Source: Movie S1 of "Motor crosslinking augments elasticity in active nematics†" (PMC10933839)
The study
The authors crowd short (2 µm) actin filaments onto an oil-water interface with methylcellulose to form a two-dimensional nematic, then add synthetic motors built from Chara myosin XI heads. They vary ATP and the number of heads per motor, and compare structure and flow with models. There are no cells.

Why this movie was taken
It compares one motor type, probably four-headed clusters at 120 pM, at four ATP concentrations: (A) 6, (B) 16, (C) 40 and (D) 100 µM, left to right. Actin is labelled with TMR and imaged by spinning-disk confocal. Because of polarization, filaments oriented vertically look brighter than those oriented horizontally, so grey level reports orientation. One frame every 2 s, clock 0 to 98 s. Scale bar 10 µm.

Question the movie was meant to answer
How do the pattern and motion of the nematic compare between ATP concentrations?

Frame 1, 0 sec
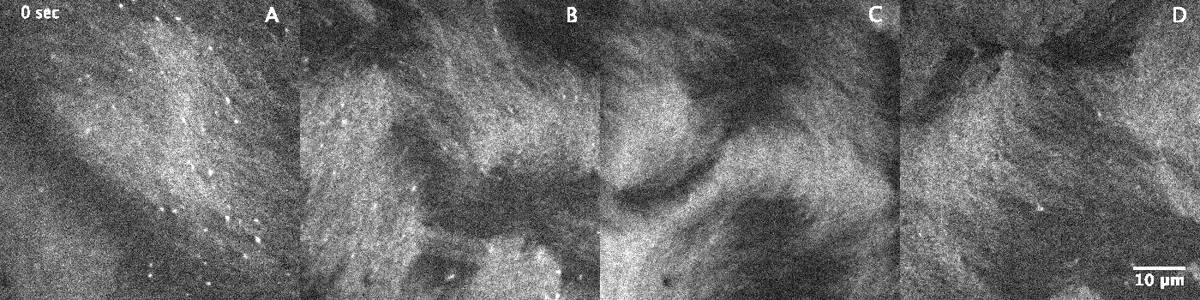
Short actin filaments, pressed onto the oil-water interface by methylcellulose, form a dense layer in which neighbours align but have no shared head-to-tail polarity: a two-dimensional nematic. Clusters of probably four Chara myosin XI heads can bridge filaments and walk toward their barbed ends, so antiparallel neighbours slide apart. In other extensile filament-motor layers this sliding pushes outward along the filament axis, bends the aligned layer and creates pairs of +1/2 and -1/2 defects, while filament elasticity resists bending. ATP sets both drive and grip: when it is scarce, heads wait longer in the strongly bound rigor state, so clusters step slowly and probably also act as crosslinkers, as kinesin clusters do between steps in microtubule gels (PMC9617906). The comparison from 6 to 100 µM therefore probes speed and pattern together.

All four layers are already distorted, since the polarization contrast reports patches of differing filament orientation. At 6 µM the filaments turn gradually across a broad domain; at 16-100 µM orientation changes more abruptly. In the 40 µM close-up, filaments curve along a narrow band whose orientation differs from both flanks, consistent with strong bending. Bright puncta, perhaps small actin aggregates, are about equally common at 6 and 16 µM, fewer at 100 µM and almost absent at 40 µM. One frame cannot reveal flow or prove that ATP caused these differences.

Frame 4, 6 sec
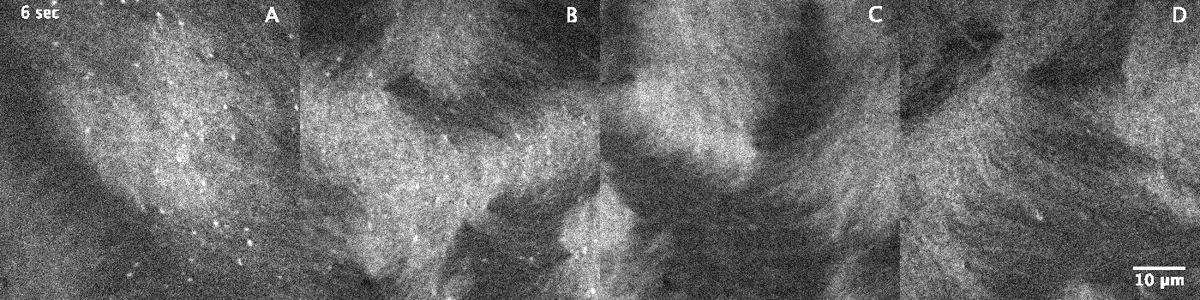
The filaments at 16 and 40 µM ATP are being carried and reoriented within seconds, while the layers at 6 and 100 µM change far less. The 40 µM nematic changes most: its narrow bent band opens into a pointed wedge by 2-4 s, then merges with neighbouring filaments of similar orientation by 6 s as the domain above pushes several micrometres into it. Bending that grows rather than relaxes is what motor-driven extensile sliding would produce, and the wedge tip may be a defect, though the director is too poorly resolved to assign its charge. At 16 µM, the less vertical band between two domains shrinks as they join.

The 100 µM layer keeps its fan of filaments, and its punctum, like those at 6 µM, drifts only about 2 µm; yet a wedge of flatter filaments above the fan advances at about 1 µm/s, so the layer is not still. Activity here therefore does not simply rise with ATP. Probably slow, rigor-bound heads limit 6 µM, whereas at 100 µM heads detach so quickly that clusters bridge two filaments less often. One field per condition leaves local differences possible.

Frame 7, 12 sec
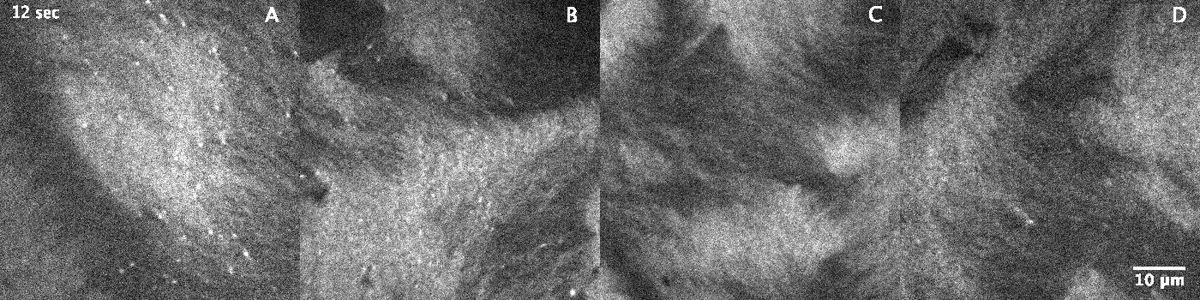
The 40 µM nematic now replaces its orientation pattern almost entirely within 6 s. By 8 s its steeply oriented domain narrows to a downward-pointing wedge; by 10 s that domain has moved to one side, and by 12 s only a small remnant is clear, with less vertical filaments across its former place and another steep patch below. Both transport and rotation probably contribute, since 2 s sampling is too coarse to match every domain edge. This looks like sustained bending turnover, as expected when sliding repeatedly outpaces elastic relaxation. Chara corallina myosin XI moves actin at about 20 µm/s in other work (PMC8872768), so such flow is plausible even with limiting ATP.

At 16 µM, the same domains remain recognizable while their cusps and edges travel about 1 µm/s or more. The 6 µM layer keeps its pattern and its puncta drift only about 2 µm over the interval. At 100 µM the punctum moves no farther, but the flatter wedge above the fan still advances at about 0.7 µm/s. The non-monotonic trend therefore persists, although low ATP turnover at 6 µM and weak bridging at 100 µM remain inferred causes.

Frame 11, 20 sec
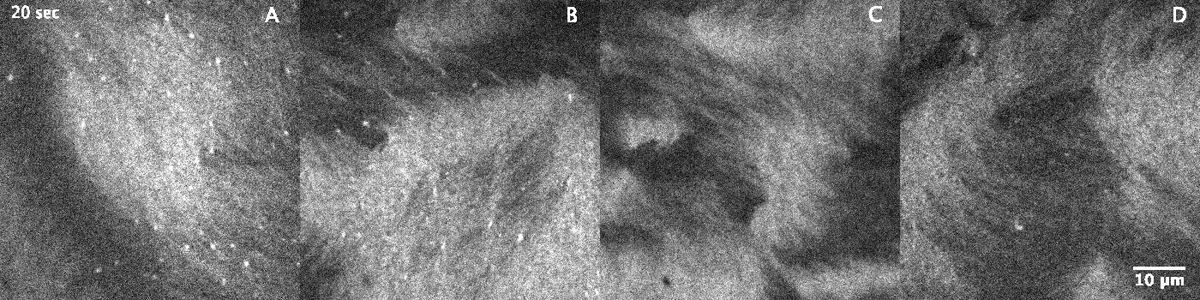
At 40 µM the nematic again replaces its pattern within the interval, in a sequence that suggests repeated buckling of aligned filaments. Less vertical filaments form a broad band by 14-16 s, while the steep domain below narrows to an arched strip. By 18 s the strip has a curved tip, and by 20 s a steep band cuts across where filaments lay flatter. Extensile sliding bending an aligned layer would probably do this, though inflow from neighbouring areas could contribute.

At 16 µM, actin is carried, not just reoriented: a punctum beneath the steep domain travels about 15 µm in 8 s, near 2 µm/s. A dark notch on the domain's opposite flank, a possible defect core or gap, moves about as fast on a converging path, while the steep domain expands over the less vertical patch.

At 100 µM the central fan turns flatter as the wedge above it advances about 0.6 µm/s, although its punctum drifts only 2-3 µm. At 6 µM the broad domain persists, its edge swinging slowly toward vertical while puncta drift 2-3 µm. Change thus remains strongest at intermediate ATP in these fields; 16 µM differs from 40 µM more in pattern turnover than in evident stalling.

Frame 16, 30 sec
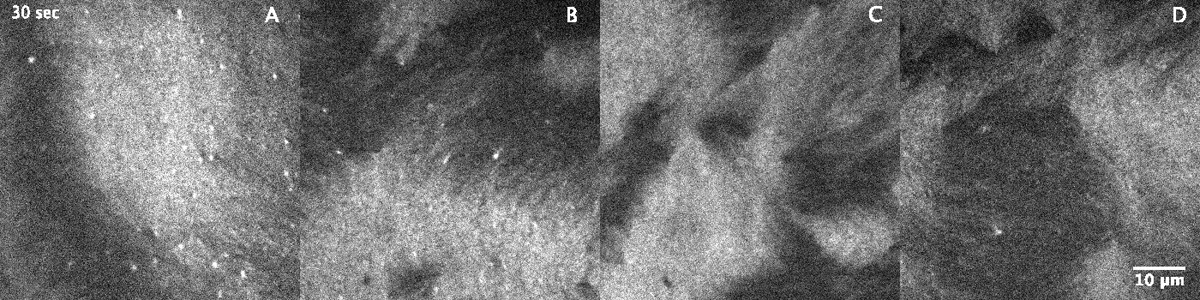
The nematic at 16 µM ATP now breaks up its long-lived pattern, showing that bending can build there as at 40 µM, only more slowly. A patch of less vertical filaments lengthens inside the steep domain until 26 s, thinning the layer above it to a strip; by 28 s the strip has opened, leaving an isolated remnant. Puncta and a dark gap near the domain's base move at roughly 1.5-2 µm/s, so transport and rotation act together. Sliding probably amplifies a small bend until the aligned layer gives way.

At 40 µM the same sequence takes seconds: filaments curl into an arch by 26 s, a less vertical core opens beneath it by 28 s, and a steep wedge replaces both by 30 s. Defects are likely, but their charges remain unresolved.

At 100 µM the central fan goes on turning less vertical, sharpening the boundary with its steep neighbour. The flatter wedge at its margin extends at about 1 µm/s, while the punctum drifts only about 4 µm, so that one tracer samples a quiet part of the layer. At 6 µM the broad domain persists with slow drift as its edge keeps swinging toward vertical.

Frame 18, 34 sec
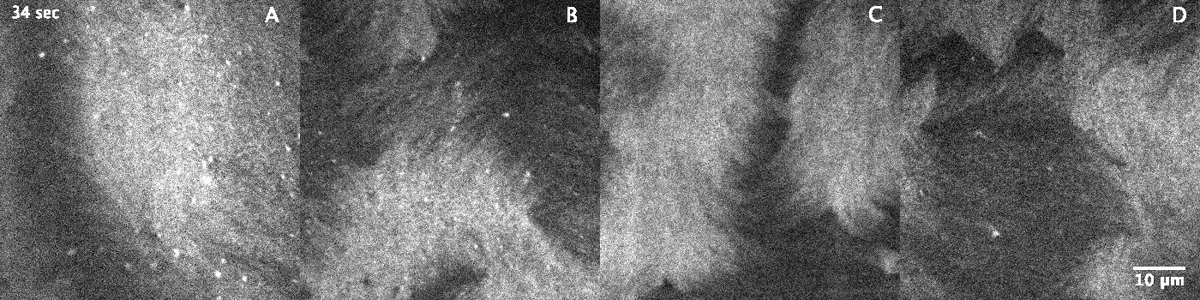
The 40 µM nematic rebuilds its pattern within one sampling interval and then begins erasing the new one. By 32 s the steep wedge has become a tall column, split from its steep neighbour by a channel of less vertical filaments. By 34 s that channel has narrowed, and the diagonal filaments beyond it have turned steeper and extended downward. Renewed rotation after each rearrangement suggests that sliding keeps destabilizing the aligned layer, probably through bending and defect motion.

At 16 µM the broad steep domain loses its shoulder, leaving a peak beneath arching filaments. A punctum above it rises about 8 µm, near 2 µm/s, again coupling transport to bending.

At 100 µM the flow is uneven: the lone bright punctum moves only about 1 µm, yet a steep cusp advances nearly 1 µm/s and a side patch shrinks to a remnant as flatter filaments expand. Motors there still rearrange the layer, so bridging is weakened at most, not abolished. At 6 µM puncta in the intact domain move no faster than about 0.5 µm/s, rising along one flank and sinking near the opposite lower edge.

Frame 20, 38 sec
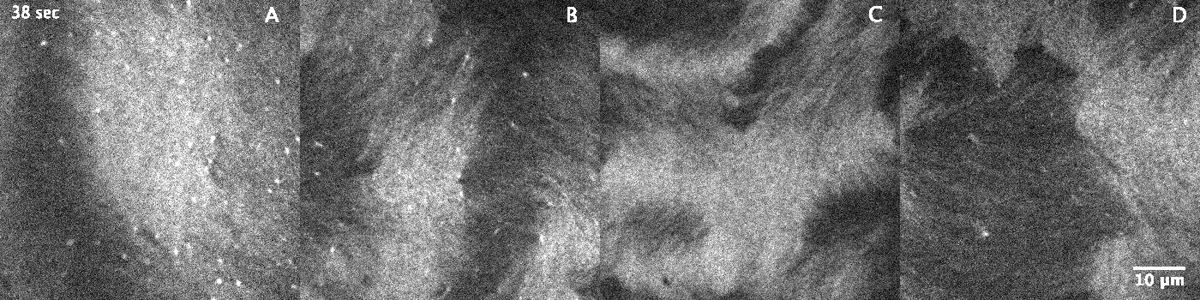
The 40 µM nematic breaks its columns by bending across them, the clearest sign yet of a bend instability. By 36 s the columns join as the lower channel closes. By 38 s flatter filaments cut across the left column, leaving an arched strip above a steep domain that encloses a flatter pocket. Bands crossing the former filament axis are what extensile sliding should produce, although inflow could contribute.

At 16 µM, flatter filaments invade the steep peak from one side. Their cusp advances about 13 µm in 4 s, outrunning a nearby punctum moving near 2 µm/s, so filament rotation or defect motion probably adds to transport. The steep domain is pinched to a waist and split from its lower neighbour.

At 6 µM, puncta on one flank rise 1-2 µm while those at the opposite lower edge sink about 1 µm: the layer shears slowly. A small notch beside scattered puncta may be a forming defect or gap. At 100 µM the cusp still advances about 1 µm/s.

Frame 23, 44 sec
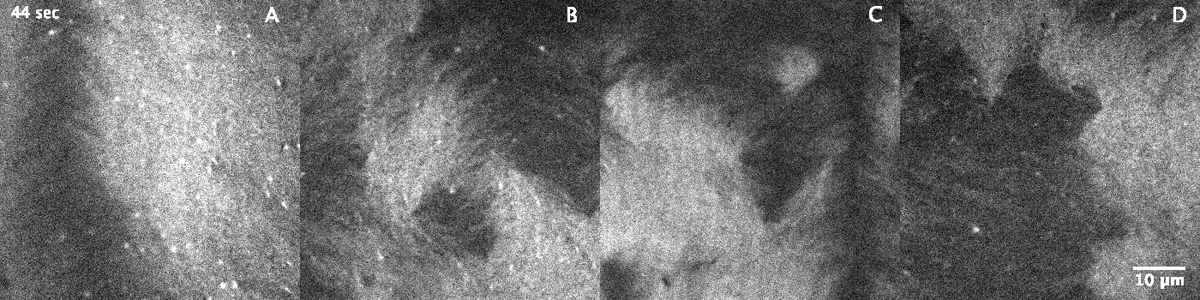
The 40 µM nematic both opens and erases bends within seconds. Flatter filaments first break the arched strip and widen the pocket below it by 40 s. By 42 s the pocket curls into a crescent as a steep column rises beside it, and by 44 s steep filaments have almost refilled it. Ongoing sliding that rotates filaments and carries them along would do this; simple elastic relaxation should calm the layer, yet a fresh flatter wedge cuts in alongside.

At 16 µM, the flatter filaments penetrating the steep domain become a pocket, enclosed by 44 s as its neighbour's peak jumps about 15 µm in 2 s. A nearby punctum moves only about 1 µm/s, so rapid filament rotation probably dominates.

At 6 µM the notch fades by 44 s while slow shear continues, so no lasting defect is shown there. At 100 µM a tip of flatter filaments advances into the steep domain at about 1.4 µm/s, while the central cusp slows to about 0.5 µm/s: local activity without pattern turnover.

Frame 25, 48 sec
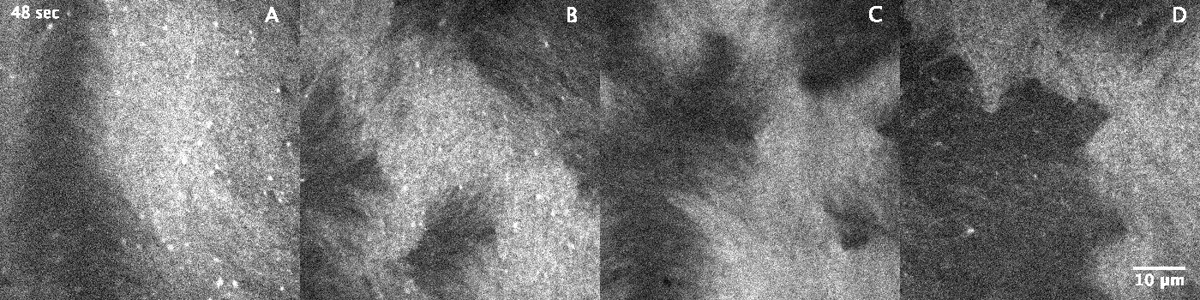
The 40 µM nematic now gives up the steep alignment that had just refilled it: the recovery lasted about one sampling interval. By 46 s flatter filaments sweep into the steep domain as a broad downward-pointing wedge, and a diagonal channel cuts in beside it. By 48 s flatter filaments occupy much of the former domain, a tongue of steeper ones survives between two flatter regions, and the channel has broken, leaving an isolated pocket. Renewed motor-driven bending probably does this, with flow from neighbouring areas helping.

At 16 µM, the steep domain spreads over the flatter filaments above it, shifting their boundary by more than 10 µm, while a punctum among them stays within about 2 µm. Filament rotation therefore dominates there. The enclosed pocket persists, its lower tip moving near 2 µm/s, as a flatter cusp approaches from the side.

At 100 µM the central cusp nearly stalls, and the flatter tip slows to roughly 0.7 µm/s, so activity there is intermittent. The 6 µM layer only continues its slow shear.

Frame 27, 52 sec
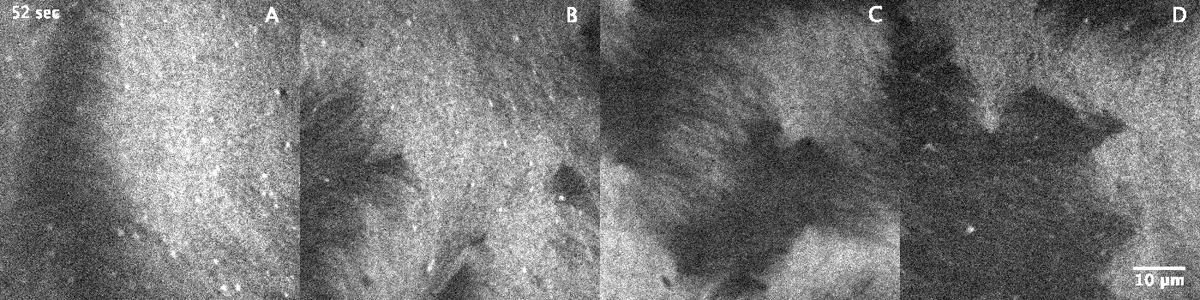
The 40 µM nematic again bends across its own axis. At 50 s flatter filaments merge into one large domain beside the steep column; by 52 s they cut through it as a diagonal band, leaving steep filaments above, ending in a downward cusp, and below. Meanwhile filaments behind this front turn steeper again. Sliding probably drives this relay, though inflow may contribute, and the cusp's defect charge is unresolved.

At 16 µM both modes show side by side. Steep filaments split and nearly erase the enclosed pocket, yet its side tip stays within about 2 µm, so rotation probably dominates there. On the opposite flank, another flatter pocket enters together with a punctum at its edge, moving near 2.7 µm/s: transport.

At 100 µM the stalled central cusp resumes at about 1 µm/s and the flatter tip sharpens as it advances about as fast, while the lone bright punctum, at least 20 µm from either, barely moves. Activity probably concentrates at these distorted boundaries. The 6 µM layer still shears slowly.

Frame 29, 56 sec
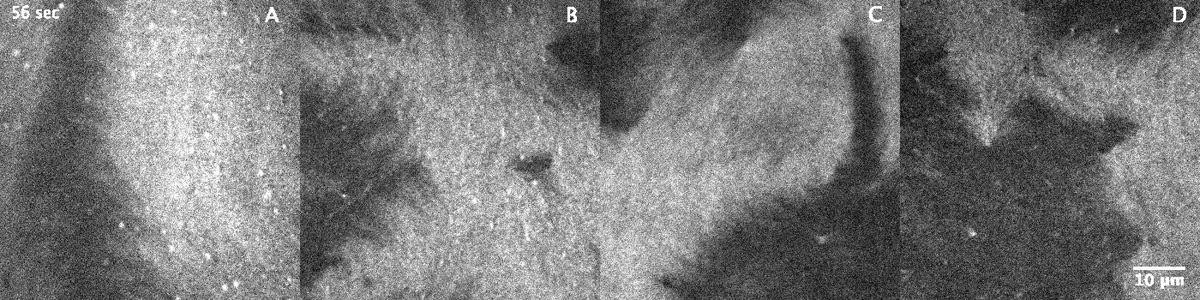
The 40 µM nematic swaps alignment between neighbouring regions rather than settling. By 54 s filaments across the flatter diagonal band have turned steep, joining the left and upper steep domains, while flatter filaments replace nearly all of the steep lower-right patch. By 56 s the merged domain has broadened, but a flatter channel roughly 25 µm long runs along its curved flank, its upper end now closed. Alignment thus recovers locally while distortion persists at the margin; continued sliding probably keeps displacing bends, with flow helping. Defect charges stay unresolved.

At 16 µM the enclosed pocket flattens and travels with the punctum beside it, at about 2 µm/s and then 1 µm/s, so transport dominates there. A flatter wedge enters from the upper flank, while the lower pocket retreats and disappears, closing or leaving the field.

At 100 µM the central cusp and flatter tip advance about 0.6-0.7 µm/s, and filaments beside the fan steepen while the distant lone punctum moves under 1 µm. The 6 µM layer keeps its domain and slow shear.

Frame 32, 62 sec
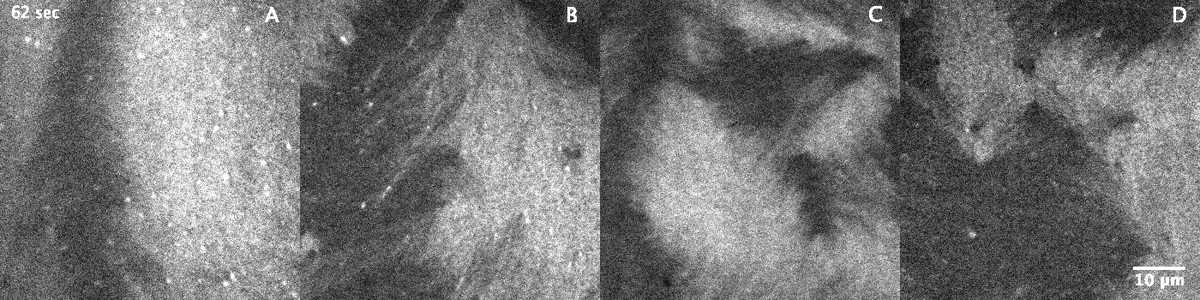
The 100 µM nematic pinches off part of its pattern. From 58 s steep filaments close in across the mouth of the flatter tip, and by 60-62 s they have cut off a pocket that is shrinking. Puncta or short bundles sit in the closing mouth, and the only clear tracer lies over 30 µm away, so the frames cannot separate filaments rotating across the neck from filaments carried into it. The central cusp slows from about 0.9 to 0.3 µm/s. The same kind of pinching occurs at 16 µM within seconds.

At 40 µM the merged steep domain fails again. Its filaments tilt at 58 s, a flatter arched band crosses the whole field by 60 s, and by 62 s the band breaks up as steep filaments refill below, leaving an isolated pocket. Sustained sliding probably drives this bending.

At 16 µM flatter filaments take over the upper flank, their front jumping about 12 µm in 2 s while a punctum among them moves about 0.6 µm/s, so rotation dominates. The older pocket travels with its punctum while shrinking.

At 6 µM puncta at the domain edge rise about 0.8 µm/s while lower ones hardly move: slow shear.

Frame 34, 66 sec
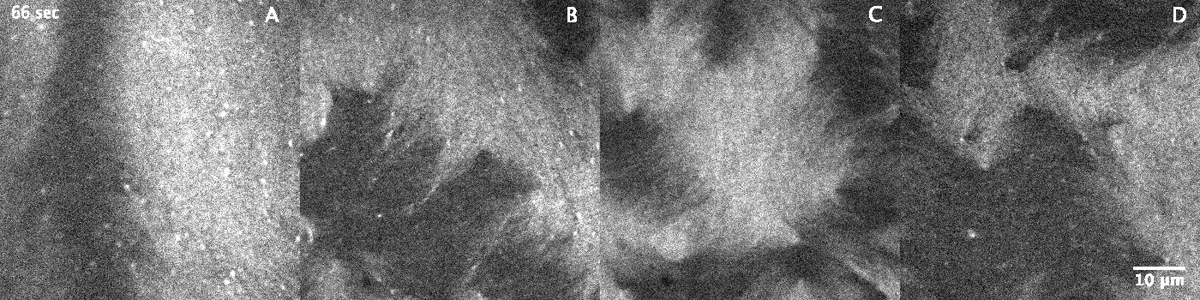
The 40 µM nematic clears its flat arched band as steep alignment spreads through it. By 64 s steep filaments rise as a central peak while a flatter wedge presses down beside it and the isolated pocket vanishes; by 66 s they fill the centre and reach the upper domain. Flatter filaments meanwhile occupy the flank and extend below, so distortion is probably relocated rather than relaxed, as sustained sliding would do.

At 16 µM, two opposite rotations proceed side by side. Steep filaments retake the upper flank lost by 62 s, while flatter ones cut beneath, their edge jumping about 13 µm from 64 to 66 s. A punctum among them moves only about 1 µm/s, so rotation again outruns transport.

At 100 µM the severed pocket shrinks to a faint sliver and the bridge of steep filaments still holds at 66 s; the central cusp creeps at about 0.3 µm/s. At 6 µM one flank rises near 0.6 µm/s while the other barely moves, continuing the slow shear.

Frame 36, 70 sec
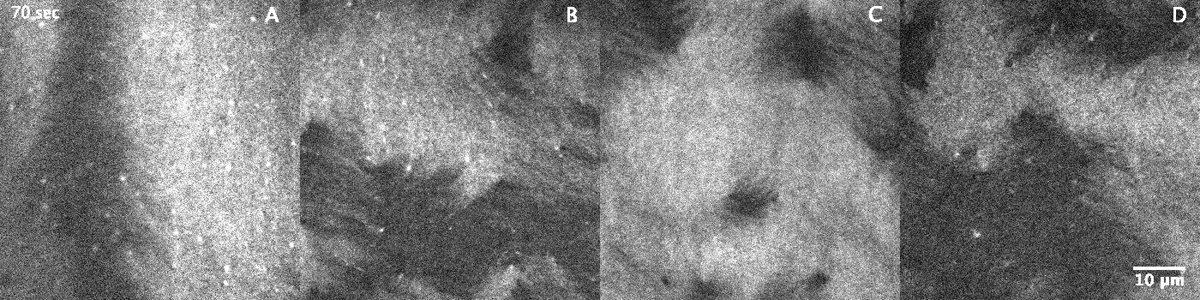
The 40 µM nematic swings to its most uniform alignment yet in this field, but only after another strong bend. By 68 s flatter filaments build a large domain on one flank, with a hooked tip, while steep filaments replace those beneath it. By 70 s steep alignment fills most of the field, leaving one isolated central pocket, perhaps the hook's severed end, and remnants at the margins. Rotation across so much of the layer within 2 s probably combines motor-driven bending with inflow; earlier recoveries did not last, so this need not be relaxation.

At 16 µM the steep front advances up to about 15 µm in 4 s. A punctum near that front seems to travel with it at roughly 2 µm/s, so transport contributes, while one among the flatter filaments moves only about 0.7 µm/s. Flatter filaments meanwhile replace steep ones along the opposite flank.

At 100 µM the steep cusp nearly stalls, but the bridge that sealed the pocket does not hold: by 68-70 s the flatter sliver appears to rejoin the flatter domain along their ragged boundary. At 6 µM the domain persists, its edge punctum rising at about 0.4 µm/s.

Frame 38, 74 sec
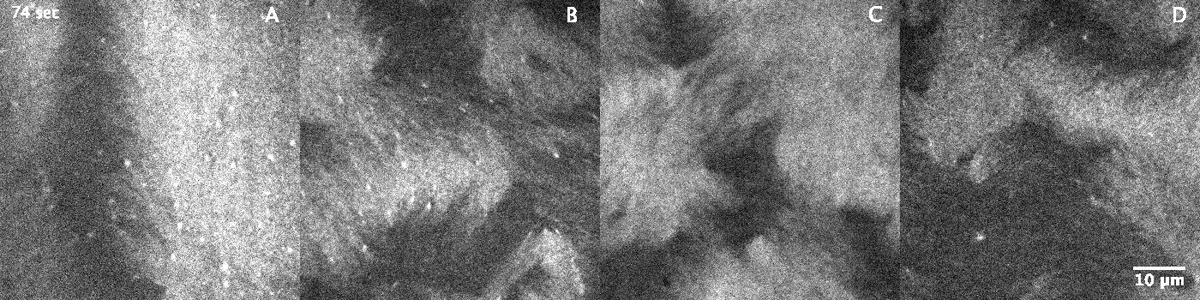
The 40 µM nematic loses its near-uniform steep alignment within one sampling interval, so that state was a pause between bends rather than relaxation. By 72 s a flatter wedge enters from one flank while two flatter pockets occupy the lower layer; by 74 s a flatter channel divides the centre into two steep domains and flatter filaments spread below. Sustained sliding probably makes aligned filaments buckle again, with inflow helping.

At 16 µM the steep domain's lower front advances about 10 µm, and puncta near it appear to travel at roughly 2 µm/s, so transport contributes. Above it, the flatter wedge's tip sweeps about 20 µm in 4 s, too fast for the puncta seen here, so filaments probably rotate. Below, steep filaments arch around a flatter pocket, a strong bend of unresolved defect charge.

At 100 µM flatter filaments open a bay along one flank of the notch between the steep lobe, formerly the downward cusp, and its steep neighbour. At 6 µM the edge punctum rises about 0.7 µm/s as those farther along the other flank barely move, and a flatter notch comes into view at the field's lower margin by 72-74 s.

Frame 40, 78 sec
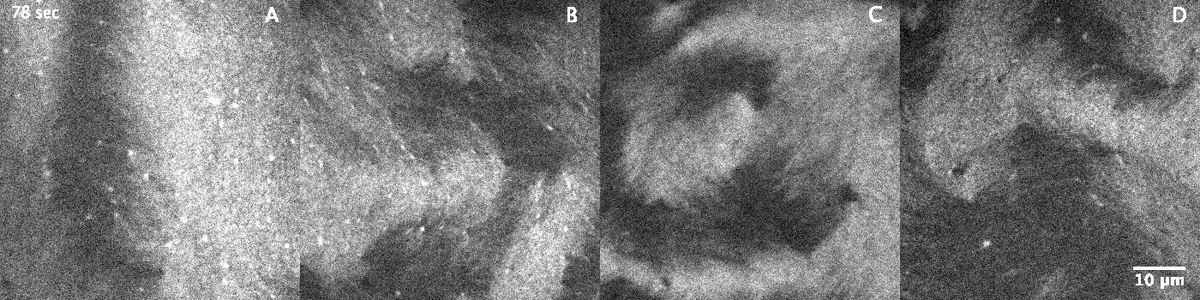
The 40 µM nematic folds its steep alignment into a lobe wrapped by flatter filaments, the most swirl-like pattern yet. By 76 s the flatter channel swells into a large domain as steep filaments close over its top and join along the opposite flank. By 78 s steep filaments curve up through it to a blunt tip, between flatter filaments above and below and outer steep bands beyond. Sustained extensile sliding probably bends the layer this way, with inflow helping; the tip resembles a +1/2 defect, but the director is too poorly resolved to assign it.

At 16 µM steep filaments fill most of the lower arch by 76 s and close its last hollow by 78 s, while their domain advances about 11 µm in 4 s. A punctum ahead moves the same way at only about 1.3 µm/s, so rotation probably adds to transport.

At 100 µM the flatter notch withdraws only about 1 µm, while the steep lobe beside it extends at about 0.9 µm/s around a dark spot, a possible gap or defect core. At 6 µM the flatter notch moves up from the lower margin at about 0.9 µm/s, close to the edge puncta at 0.6-0.9, so transport by the slow shear could carry it.

